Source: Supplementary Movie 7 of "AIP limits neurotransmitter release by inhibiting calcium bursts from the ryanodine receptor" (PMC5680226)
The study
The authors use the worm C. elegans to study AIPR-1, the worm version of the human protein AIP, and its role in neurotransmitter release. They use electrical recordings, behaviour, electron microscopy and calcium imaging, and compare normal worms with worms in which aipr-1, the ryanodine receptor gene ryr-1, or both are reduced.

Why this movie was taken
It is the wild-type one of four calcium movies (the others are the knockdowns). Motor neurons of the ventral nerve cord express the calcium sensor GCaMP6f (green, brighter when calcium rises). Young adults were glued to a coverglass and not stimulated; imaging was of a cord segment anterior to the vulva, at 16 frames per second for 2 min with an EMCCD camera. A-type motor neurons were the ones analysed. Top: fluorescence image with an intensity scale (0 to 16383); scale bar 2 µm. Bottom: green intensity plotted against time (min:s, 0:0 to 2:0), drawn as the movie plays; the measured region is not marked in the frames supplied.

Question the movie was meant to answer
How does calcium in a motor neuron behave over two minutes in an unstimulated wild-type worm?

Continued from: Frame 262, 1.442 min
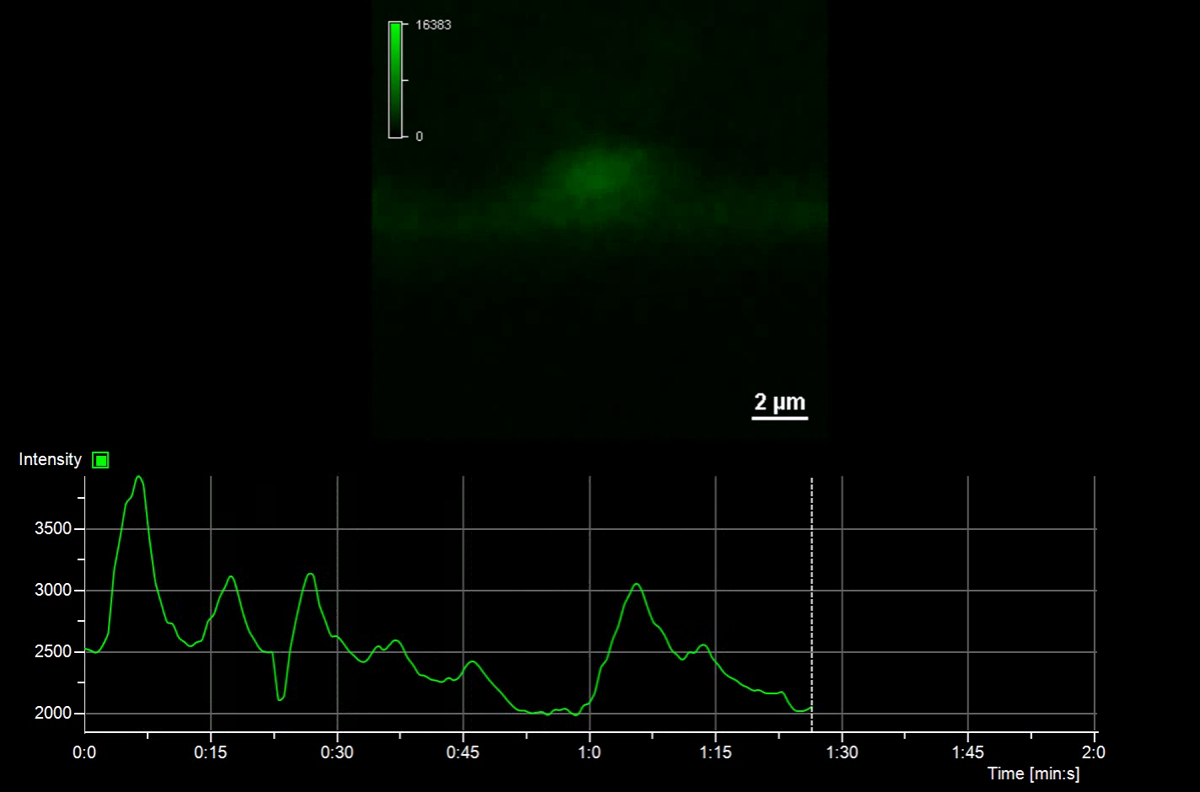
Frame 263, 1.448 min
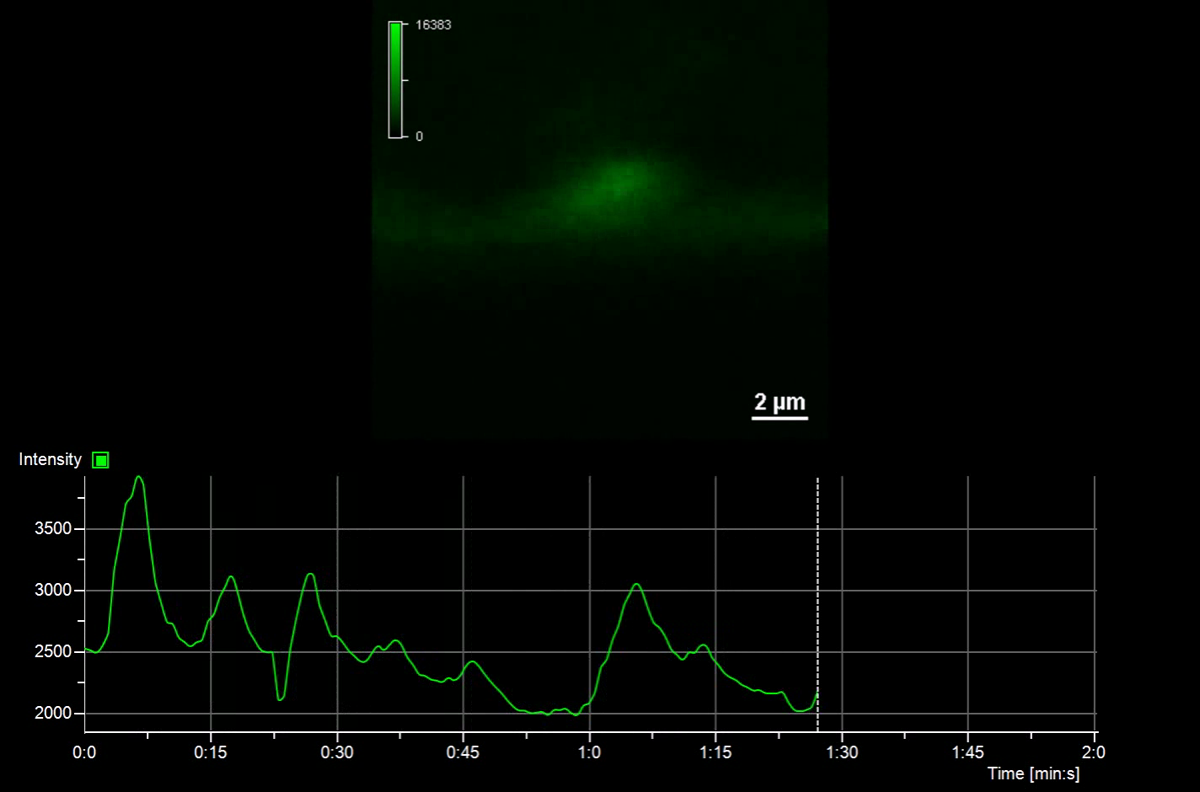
The motor neuron may be starting a new calcium transient, but so far the rise is no larger than the drop it reverses. The GCaMP6f trace climbs from about 2040 to 2160 in roughly 0.7 s, near the average rate of the rise that peaked at 65.5 s. Depolarization opening voltage-gated channels would fit, with RYR-1 release possibly adding to it.

Yet muscle probably pulls the soma about 0.6 µm along the cord and sideways with it, and the soma becomes more slanted and compact with a brighter core. Soma and cord gain about a tenth in summed light together, so either the tissue is returning to focus or calcium is rising in both. The signal has only regained its plateau from before 83 s, which leaves refocusing as a full explanation. Against that, the similar slant near 56 s raised almost no signal. If the climb continues, this would be the first clear event since the bump nearly 14 s ago.

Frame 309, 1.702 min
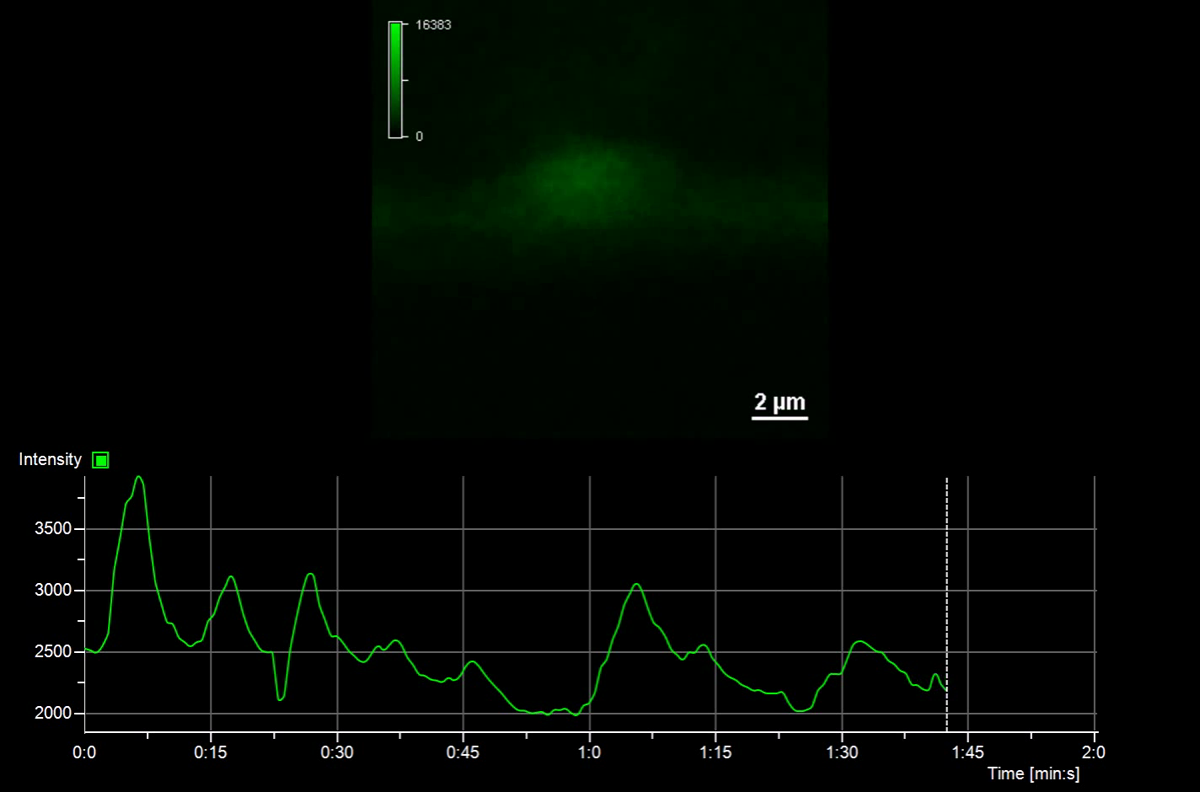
The motor neuron does produce a real but modest calcium transient, then clears most of it slowly. GCaMP6f signal climbs past its earlier plateau, pauses near 2320, rises to about 2590 at 92 s, and returns to near 2200 by 100 s. The rise is roughly half that of the 65.5 s event. The pause hints at two bouts of depolarization. The soma slides more than 1 µm during the first step and about 0.6 µm out and back during the second, so neither is a still-cell test. In the second, however, the summed light of soma and cord rises by about 15% each without clear sharpening, which supports renewed voltage-gated calcium entry, probably in cord neurites as well.

Half the rise takes more than 5 s to clear, slower than any earlier large transient even when all are measured from the same floor. That fits lingering entry, RYR-1 release or slower pumping. The soma rounds and blurs meanwhile.

This peak comes 18.5 s after the last bump, about two cycles, so a skipped cycle fits. A brief 120-unit bump follows 9 s later, near the earlier spacing, but is small enough to be movement.

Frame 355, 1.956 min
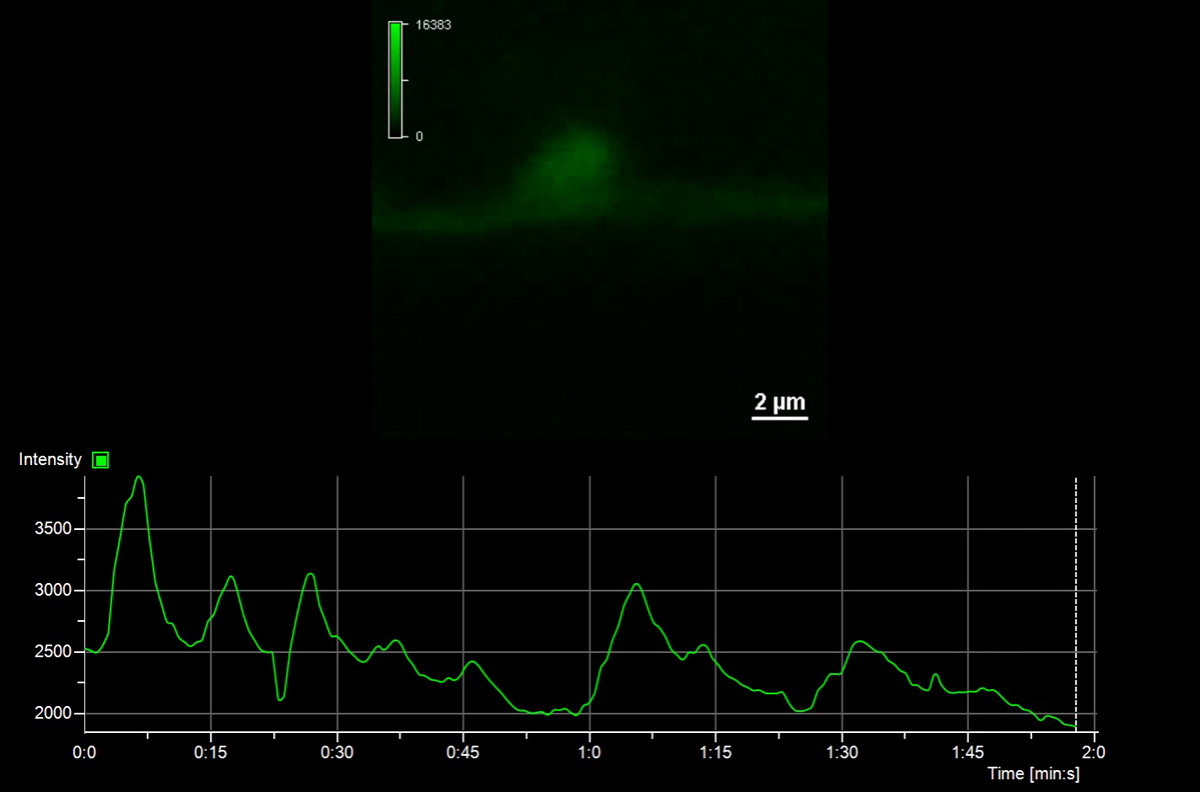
The motor neuron sinks to its lowest signal of the recording without another clear transient. The GCaMP6f trace holds near 2180, lifts by only about 30 units near 107 s, then declines slowly to about 1900 by 118 s. From about 110 s the soma stays within a few tenths of a micrometre, compact and slanted, while its core gradually dims. This is the best approach yet to a still-cell test, and it shows that a moving or rounding cell is not needed for a fall. Soma and cord dim together by similar fractions while the cord stays sharp. Modest bleaching would do this; a slow drop in calcium, as weak residual entry stops, could add to it. The signal also ends about 100 units below the earlier floor, which fits some bleaching.

Just before this, soma and cord sharpen markedly, the cord narrowing to about half its blurred width, yet the trace barely rises. Unless falling calcium masked it, refocusing alone adds little, supporting real calcium entry in the larger transients. No peak appears near 110 s, when one was due. This unstimulated neuron thus shows irregular, mostly weakening bouts, with spacing that only sometimes suggests a rhythm.

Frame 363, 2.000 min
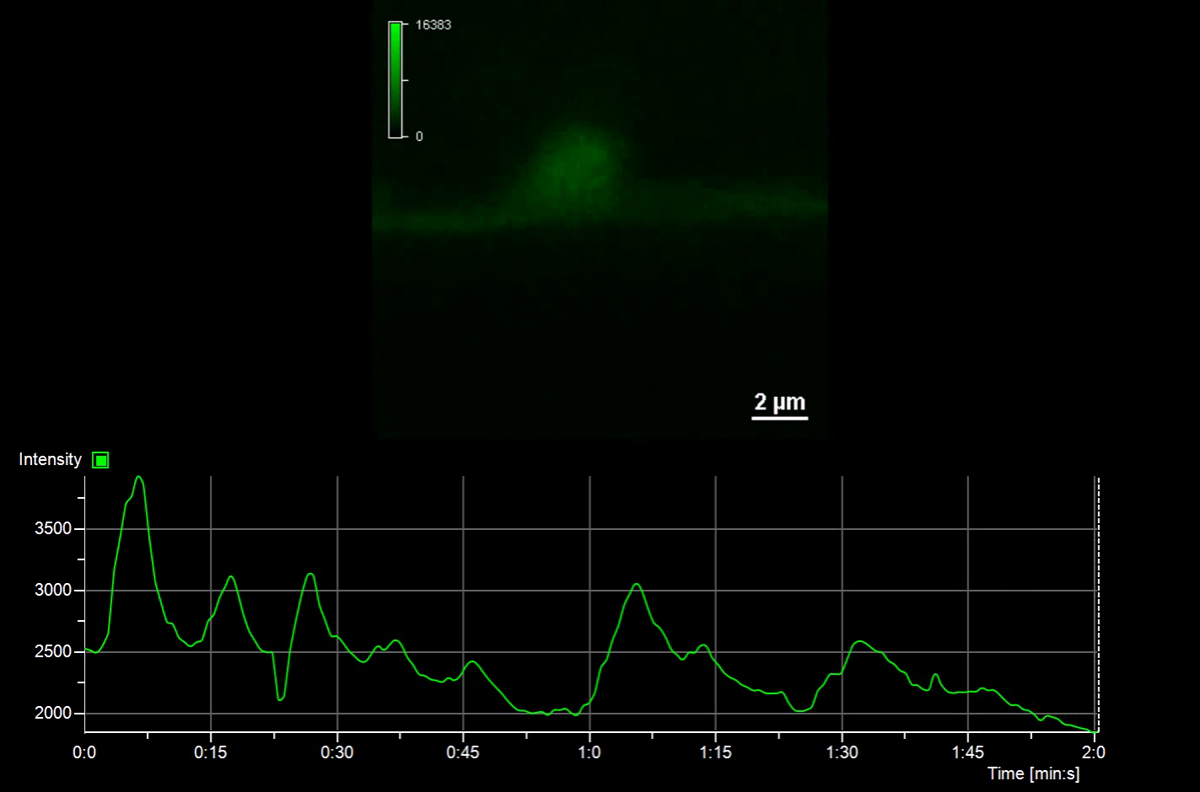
The motor neuron ends the recording at its lowest signal, with no new transient. The GCaMP6f trace slips from about 1900 to 1850 over the last two to three seconds, a loss of around 20 units per second, much like the preceding ten seconds. Clearance should slow as calcium nears rest, and this decline has not flattened, so it does not look like pumps finishing their work. Modest bleaching or slow defocus probably contributes: the soma stays within a few tenths of a micrometre but becomes rounder, softer-edged and slightly dimmer. A gradual end to weak tonic calcium entry remains possible.

Over two minutes, this unstimulated wild-type neuron produced several seconds-long transients, largest at the start and again strong after a rest, separated by quieter periods. That shows ongoing activity without applied stimulation, but not whether the neuron or its inputs generate it, or how much RYR-1 contributes. The knockdown recordings must address the latter.

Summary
The neuron probably fires in bouts: depolarization opens voltage-gated calcium channels, and release from the endoplasmic reticulum through RYR-1 may amplify the entry. Pumps and exchangers then clear the calcium. GCaMP6f reports the result in the soma and in the adjoining cord neurites, which brighten together; transmitter release is not seen. The trace starts near 2500 and climbs to its largest peak, about 3900, at 6.5 s. Smaller peaks near 3100 follow at 17.5 and 27 s, though the soma itself is dimmer at the second of these and the cord brighter. In the sharp dip between them, at 23 s, the soma really gives less light, but abruptly and during a tissue jerk, so a focus change is more likely than ordinary clearance. Weak bumps at 37 and 46 s lead into a quiet period near 2000 from about 51 to 59 s. A strong transient then reaches 3050 at 65.5 s, and a modest one reaches 2590 at 92 s. Bumps at 73.5 and 101 s are small enough to be movement. Signal ends at its lowest, about 1850, probably partly through bleaching: soma and cord fade together at the end, and the knockdown recordings also drift down. Body-wall muscle probably tugs the soma along the cord until it settles near 108 s.

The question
The movie answers this partly. In this unstimulated wild-type worm, motor neuron calcium is not steady: it rises and falls in seconds-long transients of varying size, separated by quieter periods, with no strict rhythm. The completed trace at 2.000 min shows the whole pattern; the frames at 0.282 and 0.459 min catch a second rise and a third decline, and 1.370 min shows a return toward rest. The large transients are well supported: the tracked soma brightens with them, and a strong refocusing near 105 s hardly changed the trace. The smaller bumps and exact amplitudes are less certain, because the soma moves and the trace matches a fixed area that includes cord as well as soma. One cell also cannot establish what is typical, confirm its A-type identity, or reveal the calcium source.

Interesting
First, several peaks lie 8 to 11 s apart, and two gaps of 18.5 to 19.5 s look like double intervals. An oscillator, in the neuron or its inputs, may skip cycles. In fully glued worms, however, other work found only sporadic A-type activity in intact animals, and a cycle of about 50 s once premotor interneurons and B-type neurons were removed (PMC5780044), so this faster spacing may instead follow the worm's attempts to move. Confidence is low; longer recordings, with premotor interneurons silenced or synaptic release blocked, would test it.

Second, the cord brightens with the soma in every large transient, and proportionally more than the soma at 27 s. Neighbouring neurites may be active together, or this neuron's own processes may carry the calcium. Confidence is moderate that the cord signal is real and low in its source; labelling single neurons would separate these. Clearance, by contrast, looks similar after the second, third and 65.5 s peaks when measured from one floor; only the small 92 s event is clearly slower.

Third, the soma tends to slide and slant about 2 s before signal changes, and rounds as signal falls, though exceptions occur. Stretch feedback, a shared motor command or refocusing could link them. Confidence is low; a calcium-insensitive reference fluorophore would correct for movement, and silencing the muscle would test feedback.

